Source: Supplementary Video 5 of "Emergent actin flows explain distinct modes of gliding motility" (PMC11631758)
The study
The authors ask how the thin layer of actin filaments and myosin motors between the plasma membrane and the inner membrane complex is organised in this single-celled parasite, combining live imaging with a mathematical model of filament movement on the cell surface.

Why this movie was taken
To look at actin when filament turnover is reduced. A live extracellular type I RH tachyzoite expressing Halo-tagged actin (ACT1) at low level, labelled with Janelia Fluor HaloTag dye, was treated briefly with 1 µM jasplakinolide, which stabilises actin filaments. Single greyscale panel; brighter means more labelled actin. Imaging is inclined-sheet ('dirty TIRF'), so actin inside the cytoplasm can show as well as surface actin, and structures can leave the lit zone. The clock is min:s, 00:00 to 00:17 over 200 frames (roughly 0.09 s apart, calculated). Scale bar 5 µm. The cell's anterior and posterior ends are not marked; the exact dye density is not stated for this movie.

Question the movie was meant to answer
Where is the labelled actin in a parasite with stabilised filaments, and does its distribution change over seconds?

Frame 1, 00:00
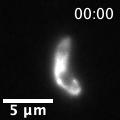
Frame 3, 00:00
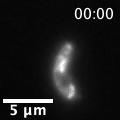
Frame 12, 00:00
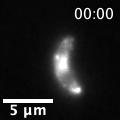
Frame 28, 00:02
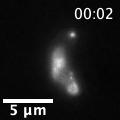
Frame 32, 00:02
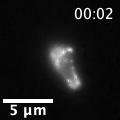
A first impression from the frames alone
The crescent reverses its apparent bend, so opposite-margin evidence for recirculation needs a cell-fixed frame. Seen: the body bulges to one side in frames 1-29, to the other in about 45-63, is nearly straight in 69-97, bulges to the first side again in about 114-160, is straight near 173 and is reversed in 177-200. Established: the tachyzoite cortex holds a fairly fixed curved shape. Inference: the parasite probably rolls by roughly half a turn, at least twice, sometimes within 1-2 s. Two passages on opposite sides of the image may therefore use the same physical face, and the reverse. Measured against the curve, outward lines lie on the convex side at about 00:01, 00:10 and 00:13 but on the concave side at 00:15. The route may thus vary between laps, and the summary's pairing of out and back margins is weaker than stated, especially for 00:06 and 00:09, when the body was straight.

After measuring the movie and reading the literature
Parasite probably rolls while actin circles it
In this one cell the banana-shaped parasite repeatedly changes which way it appears to bend, probably because it rolls, so the side of the picture on which an actin bundle travels does not always tell you which side of the cell it used.

The deciding test, a mark fixed on the cell surface, is missing from this movie. Rolling is therefore inferred, in one cell.

A Toxoplasma tachyzoite is a crescent, so the side towards which it bulges hints at how it is rolled. Measuring the bulge in every frame confirms the first reader: about -0.9 um at the start, +0.4 at 00:04, near zero from 00:05 to 00:08, -0.5 at 00:09-00:11, -1.0 at 00:13 and +0.8 from 00:15. There is also a near-straight spell in frames 136-147. The same measure is steady in two control movies and reverses repeatedly in a brightfield gliding movie where rolling and pivoting are visible.

Rolling, about 75% likely, explains this best. A crescent straightened in the plane should look longer; the straight frames look shorter, as if the ends had left the lit sheet. These frames come from few time blocks, and mild bows are short too, so tilt is mixed in. Rotation by 180 degrees is ordinary in helical gliding. But only one reversal, frames 172-177, approaches a half turn. The first is nearer a quarter turn, and spots that stay on the right margin through it count against a half turn and leave room for flexing.

What does it do to the evidence for recirculation? Between laps, image side is not cell side: outward legs run left, right, right, left, left, left. Within laps the damage is smaller. All five out-and-back pairs, one with a faint return, use opposite margins. In frames 150-171 the bundle goes out on the convex side and back on the concave side with no change in bend. The pair at 00:06 and 00:09, which the reader called especially weak, is separated by the steadiest view in the movie: bulge within about 0.2 um of zero and a right-margin spot in place. Its true weakness is that the bundle is not followed for three seconds. The paper's measured speed and oscillation along the long axis do not depend on image side.

The passages I read do not mention this cell's roll, though they discuss rolling and patch gliding. Fig. 3c appears to be this cell and to omit the fastest reversal.

Two further ideas failed. A preferred route, convex out and concave back, fits seven of nine classifiable legs (p = 0.09); one return and one outward leg contradict it. Rolling timed to the bundle's posterior turn gives p = 0.08, with two of five fast changes elsewhere. Neither is a finding. What remains is a modest caution about reading image margins, resting on known parasite behaviour.

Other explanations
1. True flexing, alone or mainly: about 15%. For: transient S shape at 172-173, spots staying right at 28-48. Against: shorter straight spells, Video 1. Roll plus flex is plausible.
2. Bundle brightness distorting the silhouette: about 5% for the whole effect. It explains brief spikes (42, 45-47, 76, 162, 191-193), not sustained bows at 48-62, 114-132, 151-160 and 177-189.
3. Tilt or ends leaving the sheet alone: about 5%. It can reduce apparent bow but hardly reverse a full crescent; it probably contributes at 30-39, 64-108, 136-147, 194-200.
4. Splice, repeats or drift: no sign in the frame-difference series; bow is measured relative to the body. Display saturation (0-89 pixels in sampled frames) does not move outlines.
5. A change of actin route in a static cell would leave the body bow unchanged, so it does not explain the bend; route change between laps remains possible.

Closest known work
Nearest: PMC11631758 (source, opened): same cell and bundle circling; rolling/patch gliding is proposed to follow from recirculation. Left as new: the measured bend reversal of this cell and which within-lap pairs it does or does not affect.
PMC3906025 (opened by passages): helical gliding includes 180 deg rotation about the curved long axis and a flip, citing earlier work. Same kind of body motion; no actin imaging and no stabiliser.
PMC3188518 (opened by passages): stabilised-actin mutants glide aberrantly; body curvature measured; no actin bundle tracked against roll.
PMC10412601 (search abstract only, not opened): F-actin path in Cryptosporidium by cryo-ET.
Hakansson 1999, tried as PMC25646: not in the open collection, not read.

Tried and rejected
Ellipse orientation does not capture bow. Chord length fails as a roll test at 172-177. Spot tracking served only in the quiet 64-108 interval; spots at 28-48 and 145-195 could not be matched securely across reversals. Bow in Video 1 is unreliable when the cell stands on end, so only elongated frames were used. Convex-out preference (p = 0.19 outward, 0.09 all legs) and posterior-turn coupling (p = 0.08; anterior-turn comparison p = 0.52) were tested and not accepted. My earlier statement that 00:06/00:09 is the strongest pair was withdrawn: it is the steadiest view, but 150-154/161-171 is the cleaner lap.

